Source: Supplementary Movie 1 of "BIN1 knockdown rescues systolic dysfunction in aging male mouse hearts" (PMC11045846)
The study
The authors compare ventricular heart muscle cells from young (about 3 months) and old (about 24 months) male C57Bl/6 mice, asking how ageing affects the calcium channels CaV1.2 and RyR2 and the response to β-adrenergic stimulation.

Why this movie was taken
It follows CaV1.2 channels at the surface of living cells by means of a biosensor. Mice were injected with a virus (AAV9) carrying the channel's auxiliary subunit CaVβ2a fused to photoactivatable GFP (green), and the cells were then isolated. TIRF microscopy shows only biosensor at or very near the membrane facing the coverslip (penetration depth 153 nm). Left: a representative young cell; right: a representative old cell. Neither has any other treatment before the drug. Both are filmed before and during 100 nM isoproterenol (ISO), a β-adrenergic agonist; the label "100 nM ISO" is seen in the later part. Dashed lines appear to outline the cells. Recorded at 10.34 frames per second at room temperature, about 29 s control then 3 min ISO; playback about 12x. No clock is printed. Scale bars 10 µm.

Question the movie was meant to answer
How does the biosensor signal at the cell surface behave before and during ISO in each cell?

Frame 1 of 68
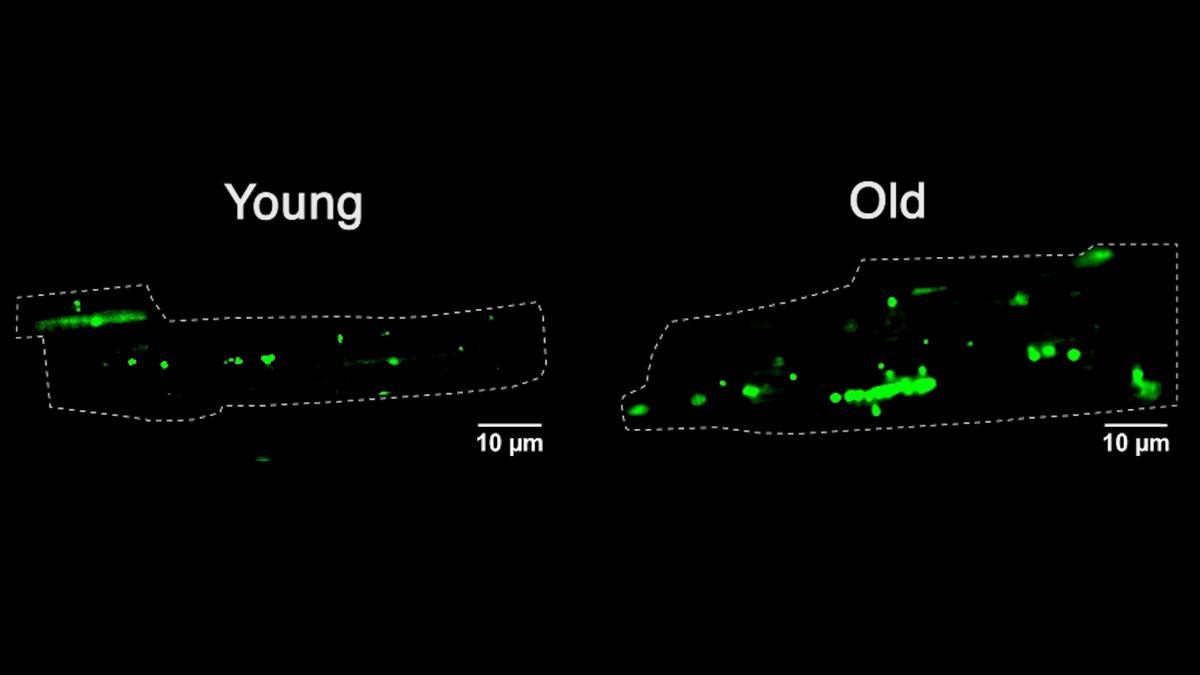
Each outlined cell is a ventricular myocyte, whose CaV1.2 channels normally open when an action potential depolarises the surface membrane and T-tubules. The calcium they admit triggers RyR2 to release more from the sarcoplasmic reticulum, and the cell contracts. CaVβ2a binds the pore subunit of CaV1.2, so its GFP tag reports channels by proxy; because β2a can also be drawn to membrane by its own palmitoylation [PMC9931737], some signal may not be channel.

ISO is about to test how this system responds to adrenaline-like drive. It activates β-adrenergic receptors, raising cAMP and PKA activity, which increases CaV1.2 opening; in earlier work on adult mouse myocytes it also sent channels from Rab4 and Rab11 endosomes to the sarcolemma within seconds to minutes [PMC8197997].

No ISO label is present, so both cells are at baseline. The young cell holds sparse, mostly small biosensor puncta at or just beneath its membrane, plus an elongated, diffuse band in the protruding part of one end. The old cell already carries more and larger clusters, including a tightly packed chain about 14 µm long, and several diffuse patches near its upper edge. This could mean that more channels are surface-resident or held in subsurface endosomes before stimulation, but viral expression, photoactivation and membrane contact with the coverslip also vary between cells, and a single frame cannot separate inserted channels from docked vesicles.

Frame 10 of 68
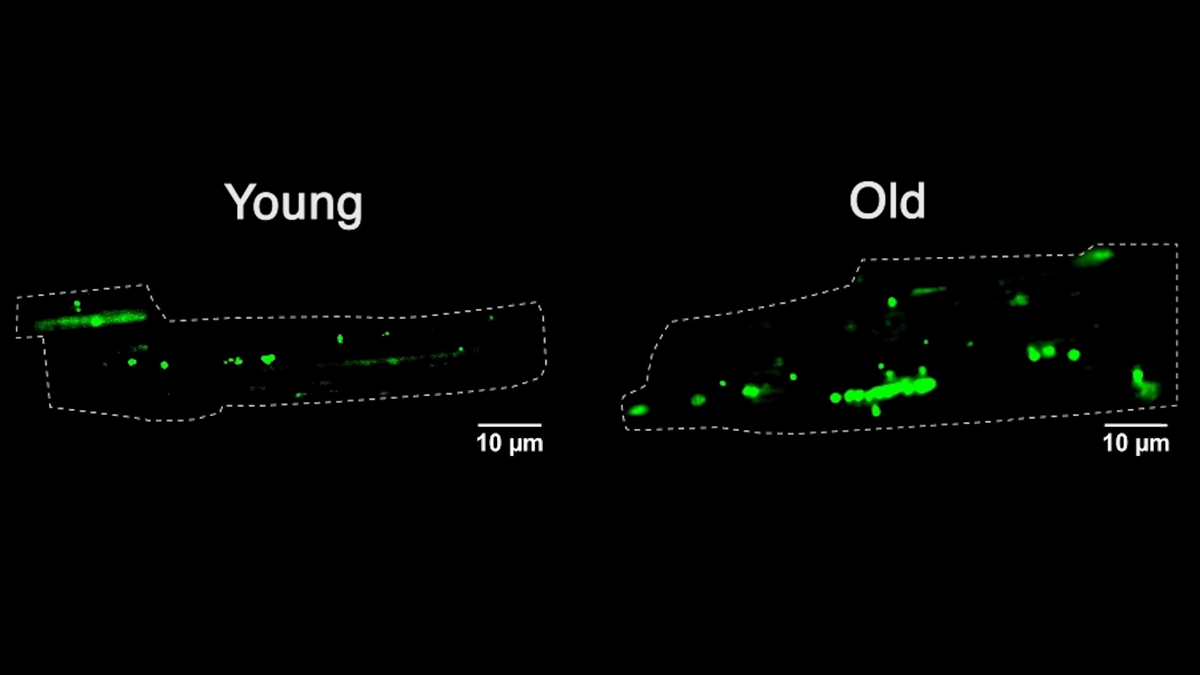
Both myocytes are still at baseline without ISO, nearing the end of the stated control period, yet the young cell's biosensor pool is not static. A faint line of CaVβ2a signal along its long axis becomes longer and more continuous, reaching about 20 µm, while the bright punctum on it fades into the line. A small punctum near the cell edge also fades and another appears farther along. Myocytes are known to insert and remove CaV1.2 constitutively, and channel-bearing vesicles have been seen lined up along microtubules [PMC8197997], so this may be basal traffic. But a slight shift of a membrane ridge into the evanescent field could also light up such a line, and bleaching could dim the punctum.

The old cell's large clusters, including the packed chain, hold their positions and gain almost nothing, but its pool is slowly losing signal. The displayed total falls about 7%, most clearly in the faint patches, with little brightening anywhere to offset it. The clusters are therefore probably anchored in membrane or docked just beneath it, while the fainter pool is removed or bleaches.

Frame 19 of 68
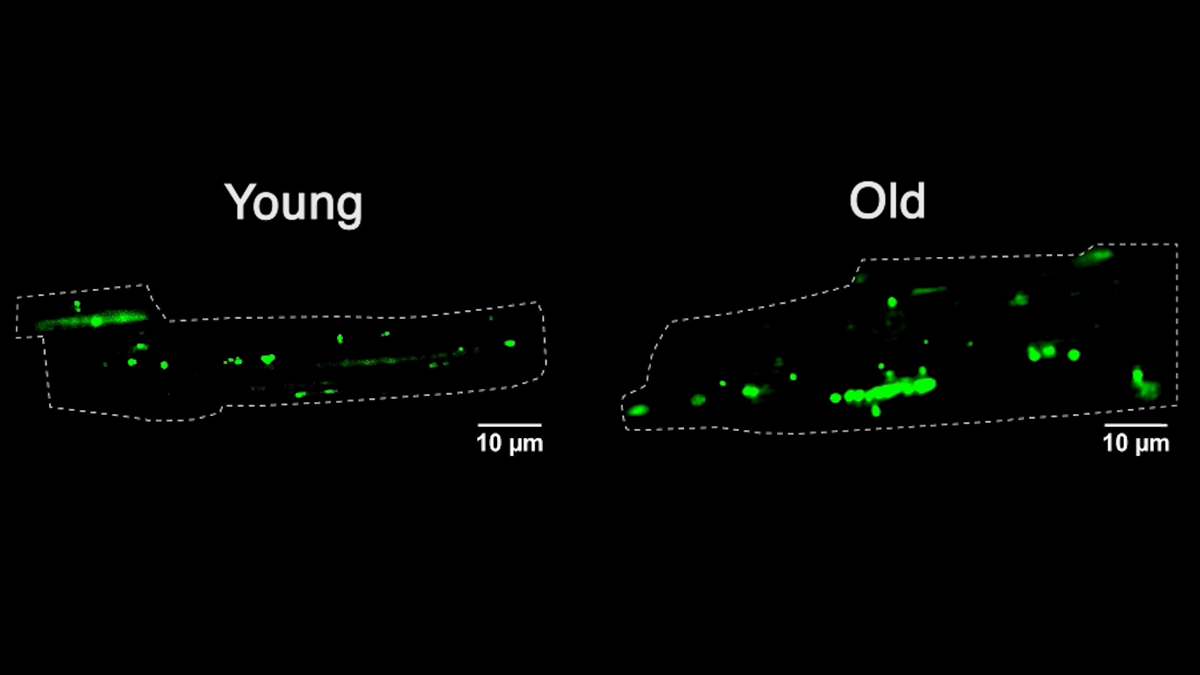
The young myocyte is adding biosensor to its near-membrane pool at discrete sites. Near its far end, a CaVβ2a punctum emerges where almost none was visible, brightens and enlarges over roughly ten to fifteen seconds, then persists. It grows in place without visibly sliding in from a neighbour, which favours vesicles arriving from deeper in the cell and docking or fusing, although TIRF intensity alone cannot prove insertion. Puncta beside the longitudinal line, near the lower edge and near the opposite end also strengthen, while another edge punctum fades, so loss continues, but gains now outweigh it several-fold.

This net rise sets in at about 30 to 40 s, close to the stated end of the 29 s control, although no ISO label is displayed. It could be early PKA-driven recruitment from endosomes, or still basal recycling.

The old myocyte's large clusters and packed chain stay in place, while its fainter patches keep dimming and its displayed total slips by roughly another 6%. Apart from one very faint patch at a corner of the outline, it forms no new clusters.

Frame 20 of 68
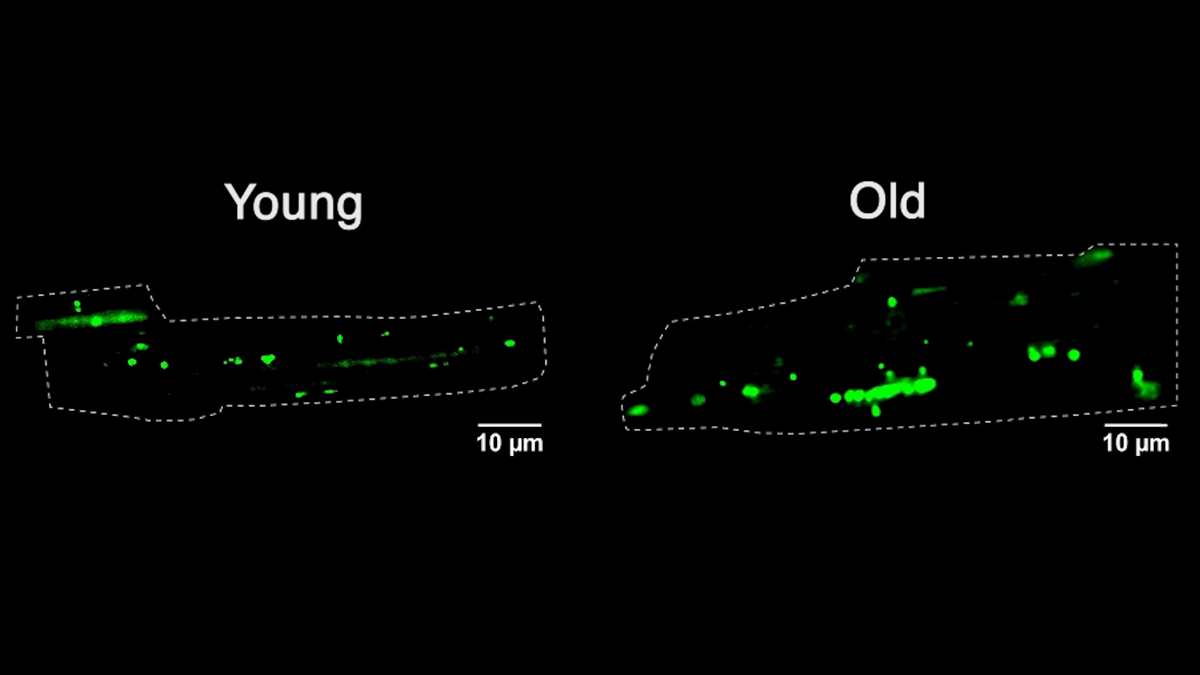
Over these roughly three seconds one site in the young myocyte is already changing. On the long-axis line, near its end toward the cell's middle, a faint spot of CaVβ2a roughly doubles in brightness after a smaller rise in the preceding frames. Because it strengthens at one place rather than along the whole line, arrival or gathering of biosensor there is more likely than the line settling closer to the coverslip, though one step this small cannot exclude flicker. It does not show biosensor moving along a microtubule.

The puncta flanking the line and those near the lower edge keep their places and sizes. They behave more like docked or membrane-anchored CaVβ2a than like vesicles in transit.

The old cell's packed chain and large clusters look unchanged over this short step. The ISO label is still absent, so neither the young cell's change nor the old cell's stillness can be read as a response, or a failure to respond, to β-adrenergic drive.

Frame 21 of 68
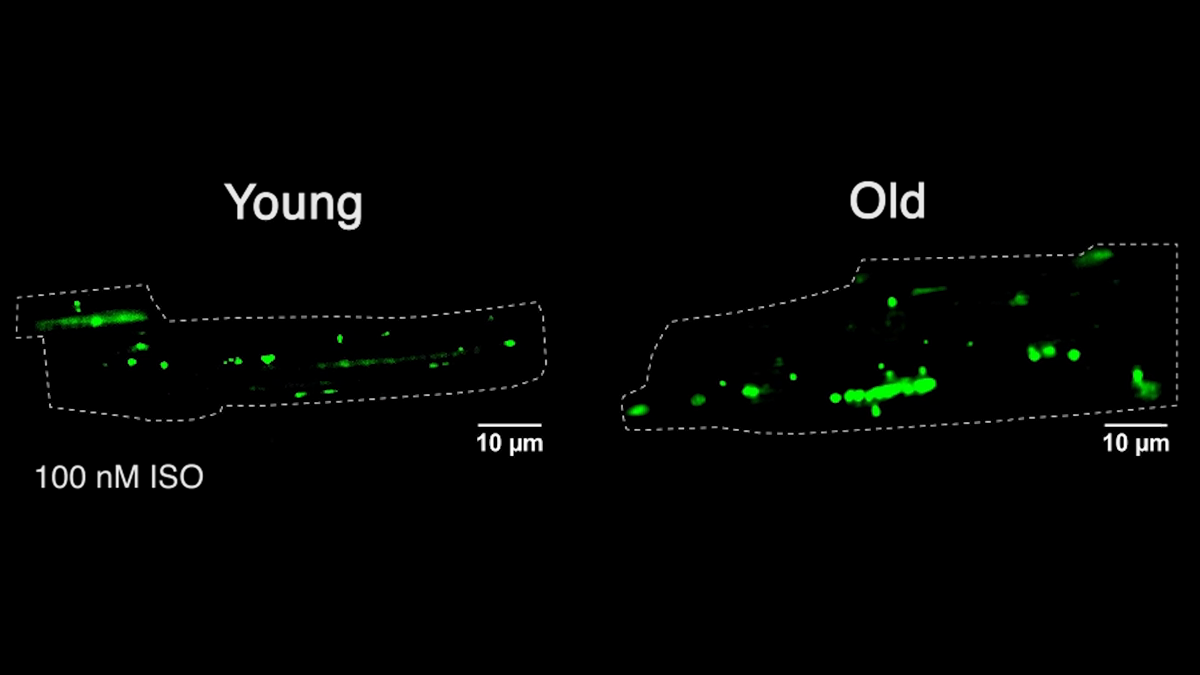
The ISO label now appears, and the young myocyte is already concentrating CaVβ2a at one site. The spot on its long-axis line, toward the cell's middle, nearly doubles again and now stands out as a swelling, and a fainter punctum appears at the line's end beside it. The rest of the young cell, and the old cell's packed chain and large clusters, match the previous frame.

The swelling began to strengthen before the label, so it is not simply a response to a drug added at this moment. A lag would be expected: the agonist must reach the cell, occupy its receptors and raise cAMP through Gs and adenylyl cyclase before PKA acts. PKA can increase channel opening by phosphorylating Rad, a CaV1.2 inhibitor, without moving any channel, so CaVβ2a-GFP would not report that step. Only delivery from endosomes, or removal, should change this signal. The clusters do not shift, so no sudden change in either cell's contact with the coverslip explains it.

If the label marks true onset, the young cell's gains so far reflect basal recycling, and later gains must exceed that turnover. The label comes later than the stated 29 s, however, and the rise began near that time, so the drug may already have been present.

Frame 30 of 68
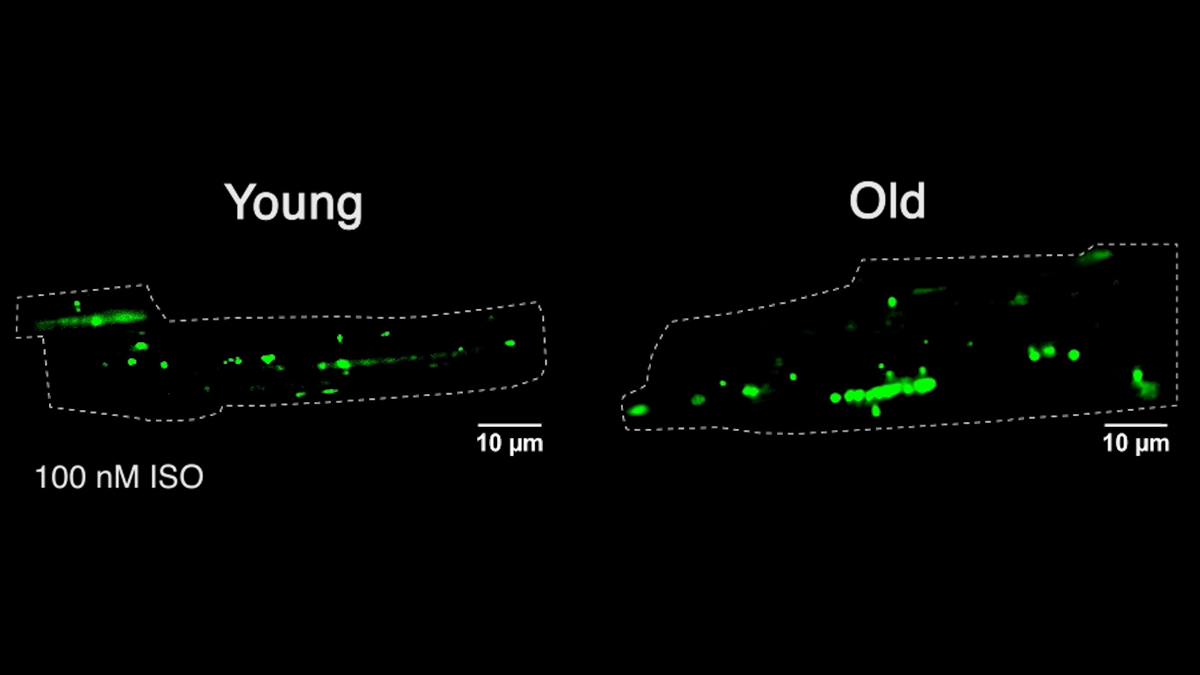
About half a minute into ISO, the young myocyte is concentrating CaVβ2a at a few sites rather than across its whole surface. The swelling already present on the long-axis line brightens and enlarges in place, mostly within about twelve seconds, then levels off. A neighbouring punctum at the line's end strengthens more gradually, and a small satellite appears beside them and persists. Fainter puncta also emerge near the lower edge and below a mid-cell cluster.

Growth that is fixed in place and then saturates fits several endosomes docking or fusing at a preferred delivery site, as ISO does through PKA in adult myocytes [PMC8197997]. However, the cell's net gain continues at the same rate as before the label, so basal recycling is not excluded. A local membrane shift is less likely, because nearby puncta stay steady. Faint puncta toward the line's far end dim, so the gain is not uniform.

The old myocyte shows no comparable recruitment; its displayed signal falls about 8%. Roughly nine seconds after the label it shortens briefly, clusters near both ends moving inward by a few tenths of a micrometre or less and back. This is probably a spontaneous contraction, which ISO favours by increasing calcium release through RyR2 [PMC3911966], though calcium is not imaged.

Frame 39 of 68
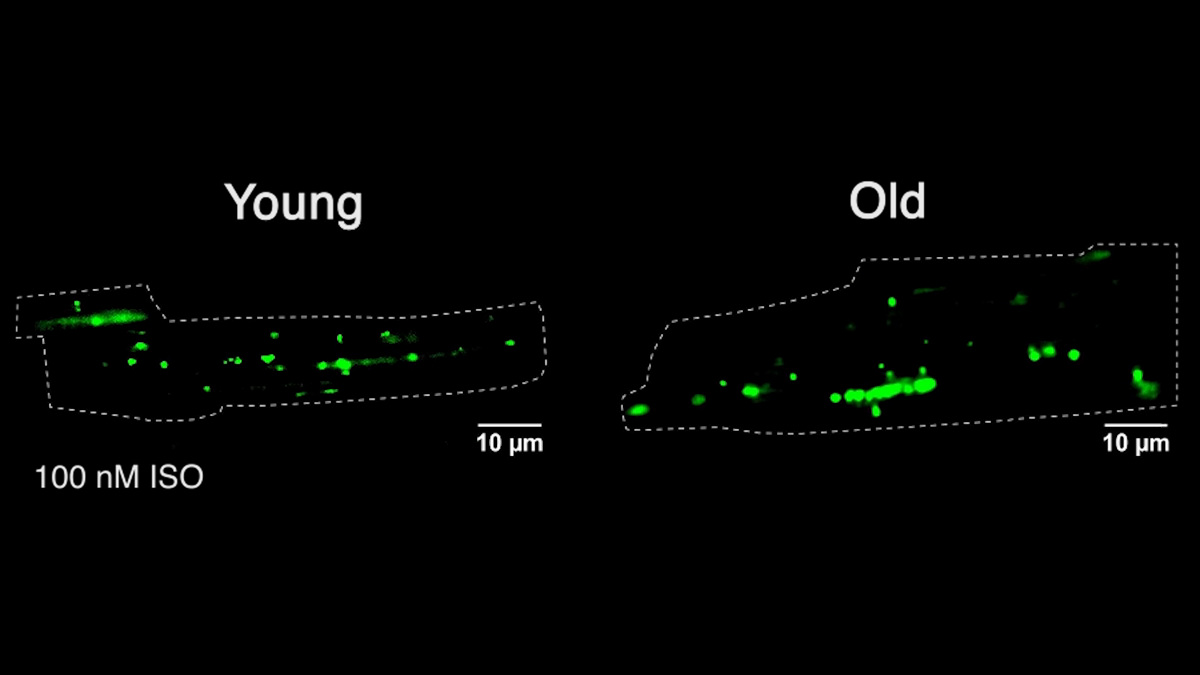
About a minute into ISO, the young myocyte's recruitment has spread to new sites. On the long-axis line, a faint swelling away from the earlier bright one grows into a compact CaVβ2a punctum within roughly 10 to 15 seconds, then holds. A second punctum, near the upper edge where almost nothing was visible, rises about as fast and persists, and a faint one already present near the lower edge strengthens about threefold. Abrupt gain in place followed by a plateau again fits endosomes reaching the membrane and docking or fusing. Several such sites in half a minute make ISO-driven, PKA-dependent delivery more plausible, though basal turnover could still contribute.

Beside an upper-edge punctum, a diffuse patch brightens more slowly and has not clearly levelled off, so there membrane settling toward the coverslip is a stronger alternative. Signal dims at the line's far end and in a lower-edge punctum, by removal, redistribution or bleaching, but gains still exceed losses.

The old myocyte's chain and clusters keep their places but form no comparable new puncta, and its signal falls by almost another tenth, so any exchange there runs toward loss.

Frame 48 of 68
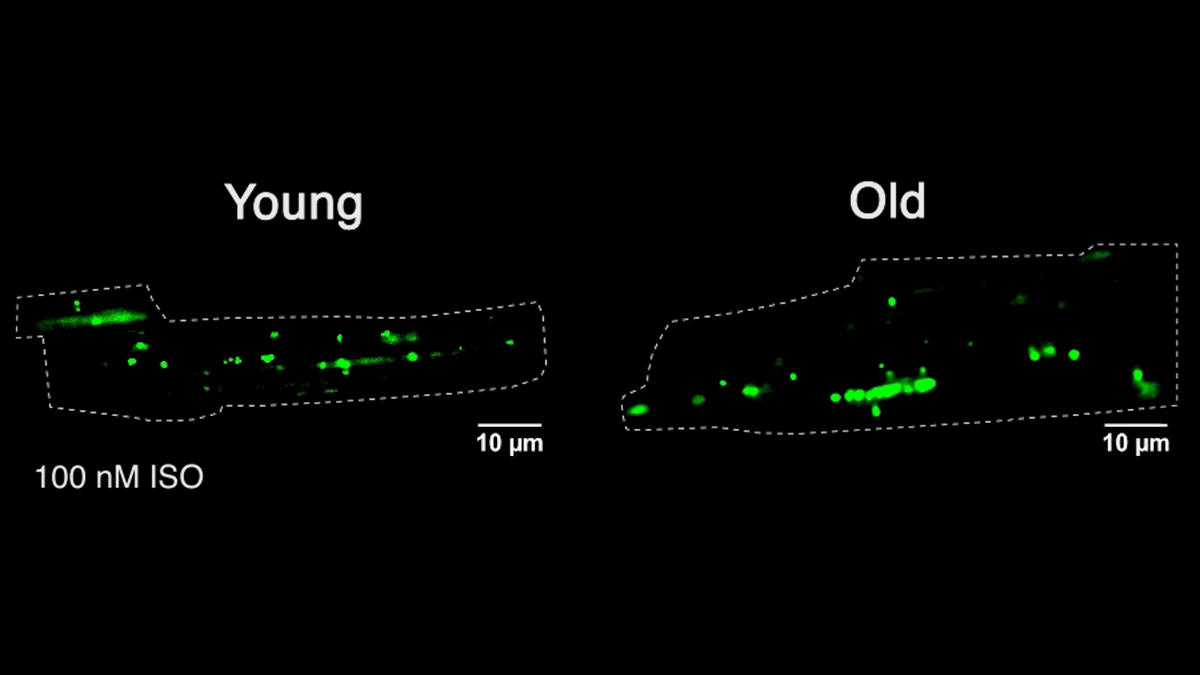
About a minute and a half into ISO, the young myocyte is redistributing its near-membrane CaVβ2a rather than simply adding more: its total has nearly stopped rising as losses catch up with gains. The diffuse patch by the upper edge keeps brightening gradually, and its fainter neighbouring lobe strengthens into a second spot. The compact punctum on the long-axis line also enlarges slightly, while the large swelling and its satellite persist. Meanwhile, two lower-edge puncta and a small one between the line and a mid-cell cluster fade steadily.

Gain and loss together suggest that endosomal delivery and removal are running side by side, perhaps with ISO favouring delivery at certain sites. The patch's slow, spread-out rise differs from the earlier abrupt puncta, so it could be gradual accumulation or membrane settling. A slight roll of the cell could brighten one edge and dim the other, although nearby upper-edge puncta stay steady. Bleaching could contribute to the fading.

The old myocyte's chain and large clusters stay in place and it again recruits nothing comparable. Its diffuse patches and the small branches of the chain keep dimming, and the displayed total drops about another 7%.

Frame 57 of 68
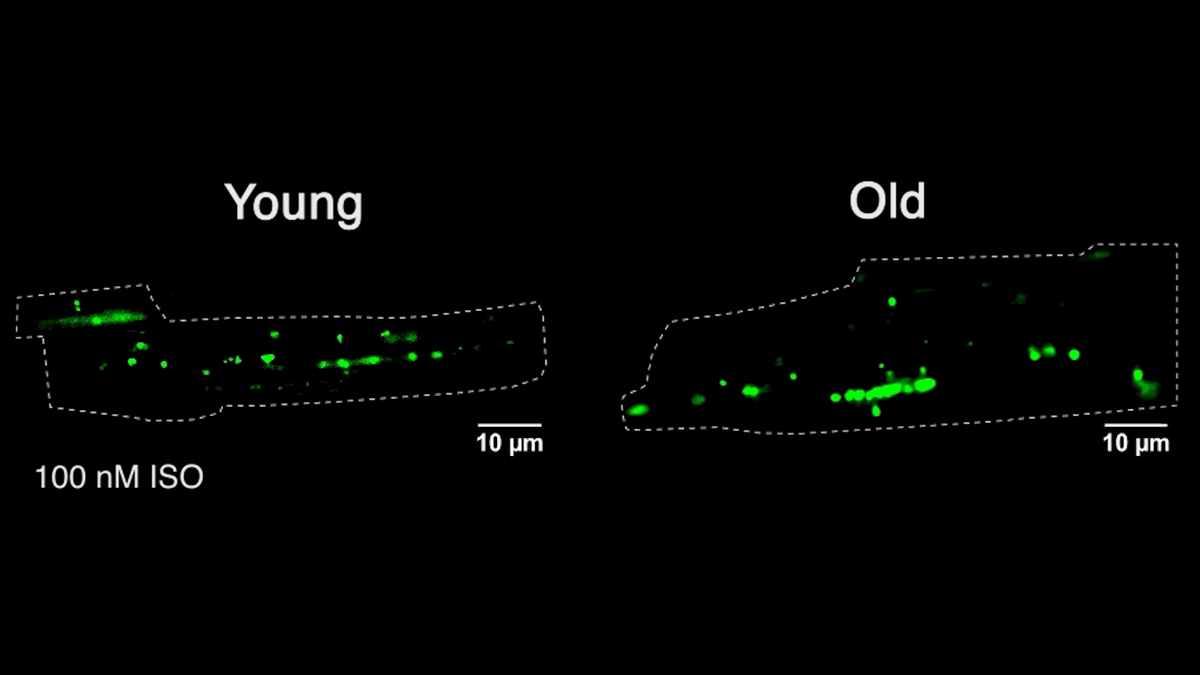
Nearly two minutes into ISO, the young myocyte is still shifting CaVβ2a between sites, but losses now exceed gains. On the long-axis line, the faint stretch beyond the large swelling condenses within about ten seconds into a bright, elongated cluster that persists. Farther along, a faint spot becomes a compact punctum over roughly 15 to 20 seconds. Both grow in place, consistent with further endosomal delivery, though biosensor already along the line may also be gathering into clusters.

The upper-edge patch brightens briefly, then dims within several seconds, so the earlier gain there was not durable accumulation. Vesicle undocking, dispersal of biosensor after fusion, or membrane lifting could explain this, although the adjacent compact spot remains. The large swelling shrinks slightly and its satellite fades, the two earlier lower-edge puncta all but vanish, and the far-end punctum and the band in the protruding end weaken, by removal or bleaching.

The old myocyte's clusters stay put with no comparable recruitment, and its dimming slows to about 5%. It again shortens for a single frame, less than before, so it is probably still contracting spontaneously while its biosensor hardly exchanges.

